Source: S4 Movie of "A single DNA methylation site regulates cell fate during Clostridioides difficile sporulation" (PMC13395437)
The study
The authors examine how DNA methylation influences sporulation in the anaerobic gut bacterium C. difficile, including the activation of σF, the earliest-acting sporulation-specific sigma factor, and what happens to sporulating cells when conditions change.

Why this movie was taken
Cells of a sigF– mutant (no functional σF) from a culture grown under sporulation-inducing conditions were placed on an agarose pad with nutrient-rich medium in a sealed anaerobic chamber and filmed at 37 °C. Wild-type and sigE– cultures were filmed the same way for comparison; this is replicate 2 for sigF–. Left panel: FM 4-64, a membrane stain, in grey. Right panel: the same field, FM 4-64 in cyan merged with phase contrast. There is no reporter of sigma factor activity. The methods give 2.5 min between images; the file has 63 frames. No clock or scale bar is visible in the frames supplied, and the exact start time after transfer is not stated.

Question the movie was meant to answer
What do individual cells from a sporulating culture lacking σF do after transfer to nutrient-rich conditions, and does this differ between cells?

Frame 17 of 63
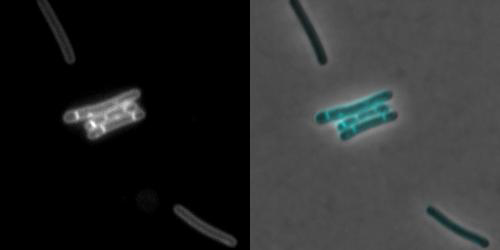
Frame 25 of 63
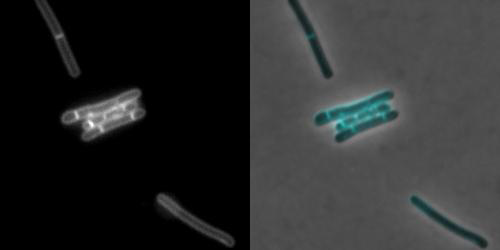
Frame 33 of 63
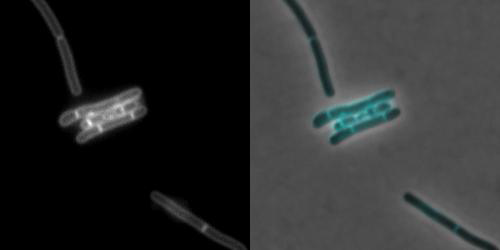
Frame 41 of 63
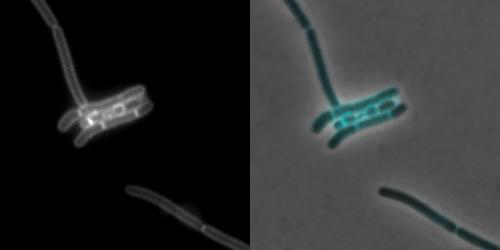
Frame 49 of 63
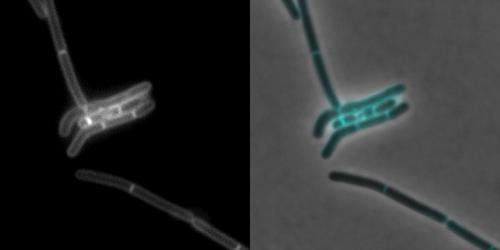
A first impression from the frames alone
Without σF, fate splits by compartment: small end compartments regrow while their mothers stay inert or die. In the frames, at least one small compartment of every septated cell elongates. The three mothers gain little length; two degenerate and one stays intact but static. σF cannot set this difference because it is absent. The block therefore seems to follow which side of the septum a compartment lies on, rather than covering the whole sporulating cell. Regrowth of sigF-null forespores is described in B. subtilis, but the background does not mention compartment-specific escape in C. difficile. Candidate causes, all inferred, are a mother left without a chromosome, residual σE in the mother, or a Spo0A-dependent mother-cell change. The result rests on three cells, and one mother in the other replicate reportedly regrew, so the rule is not absolute.

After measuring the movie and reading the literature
Cells walled at both ends lose their middles
In two movies of spore-forming bacteria lacking an early control protein, none of eight cells walled off at both ends regrew from its middle and seven of those middles collapsed, while two of three middles with only one clearly walled-off end doubled in length, so being the larger compartment does not by itself stop growth.

First, what could not be tested: these movies carry no DNA stain or σE reporter, and there is no sigF sigE double mutant. The cause of the fates below is therefore inferred.

When C. difficile sporulates it divides near one pole, making a small forespore and a large mother cell. The paper reports that cells without σF can return to growth. The first reader noticed that in this field small end compartments grow while their mothers stay inert or die.

The observation holds. In 3 of 3 septated cells at least one end compartment elongates and the mother gains little. The bottom cell's left end goes from about 14 to 47 px by frame 49 while its mother stays at 31-35 px and bursts at frames 51-53. The middle mother degenerates from about frame 12-19; its right end grows but its two left compartments do not. The top mother stays intact, gaining 5% in two hours.

The interpretation that side of septum decides does not hold. Two of the three cells have septa at both ends, a disporic form already described in this mutant. In the other sigF- movie, single-septum mothers B1 and B2 double in 72.5 min (51 to 105 px; 54 to 101 px), while of six two-septum mothers none grows: five collapse and one stays static. Pooled, 0 of 8 two-septum mothers grew, against 2 of 3 with one clear septum. Three more growing mothers have an unclear far pole; if they are single-septum, the figure is 5 of 6. The grouping was chosen after looking. The top mother of this movie goes against it unless its faint mid-cell band is a second septum, which I could not settle.

The simplest account is chromosome allocation: two polar septa can enclose both chromosomes, leaving the middle with little DNA. Pereira et al. saw strong forespore DNA and diffuse mother-cell signal. Age of the cells is the main rival, although phase darkness at frame 1 did not predict fate. Residual σE is another, since σE is partly σF-independent in this species, but mothers B1 and B2 regrow.

S12 Fig shows this field with arrows marking regrowth at end compartments; the text treats the cell as one unit and does not mention mother loss. In B. subtilis, aborted small cells and a former mother can regrow. What remains new is modest: live compartment fates that seem to follow septum number. A nucleoid stain during outgrowth, scored separately for one- and two-septum cells, would decide.

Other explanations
1. Age or vitality: two-septum cells were further along or starved longer, their mothers already failing. For: some two-septum mothers are pale in phase at frame 1, and the main middle mother fails early. Against: phase at frame 1 does not separate fates (doomed main bottom 35 and S3 RV 43; growing B1 36 and B2 67), and ends of the same cells grow. Untested: no time of septation is known. About 20%.
2. Residual σE in the mother. For: σE activity is at least partly σF-independent in C. difficile. Against: mothers B1 and B2 of the same mutant double; σE would have to be active mainly in two-septum cells. sigE- movies do not test this because σF is active there. About 15%.
3. General mother-side block (the first reader's rule). For: 3 of 3 mothers in this movie fail. Against: B1 and B2 double; B1's end compartment (about 10 to 16 px by eye) grew proportionally less than its own mother. About 5%.
4. Confinement, phototoxicity or dye. For: packed, bright clusters. Against: touching compartments have opposite fates. About 5%.

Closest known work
Nearest: PMC3789829 (Pereira 2013; passages opened). C. difficile sigF and sigE mutants form abortive disporic cells and sometimes several close polar septa; DNA strong in forespore(s), diffuse in mother; small round cells probably from detached forespores; σE partly σF-independent. Same mutant and morphology. Differs: fixed time points, no return to nutrients, no fates. Left as new here: the live fate of each compartment after return to nutrients and its association with septum number.
PMC5104909 (B. subtilis 'dwarf' cells, 2016; passages opened): small DNA-containing cells made by asymmetric division without σF or σE activity regrow to rods, and a former mother cell can resume growth. Same idea of both sides escaping an aborted polar division; differs in species, in being wild type, and in not treating two-septum cells.
PMC3738446 (C. difficile sporulation sigma mutants; passages opened): disporic or multiply septated sigE- cells; morphology only.
PMC3213189 (B. subtilis commitment; one passage opened): commitment tied to σF then σE; nothing on two-septum fate in that passage.
Dworkin and Losick 2005 was not read; seen only as a citation.

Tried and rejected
'All mothers fail': contradicted by S3 mothers B1 and B2. 'All end compartments grow': contradicted by the middle cell's two static left compartments and S3 B5's static left end; end compartments in S3 were not counted. Phase darkness at frame 1 as predictor: does not separate fates. Second septum in the main top cell: unresolved. T2, T3 and B4 in S3: septum count unresolved, growth judged by eye. B6 mother measured only at f1, later seen as a ghost. No automatic segmentation: cells touch and are about 10 px wide.

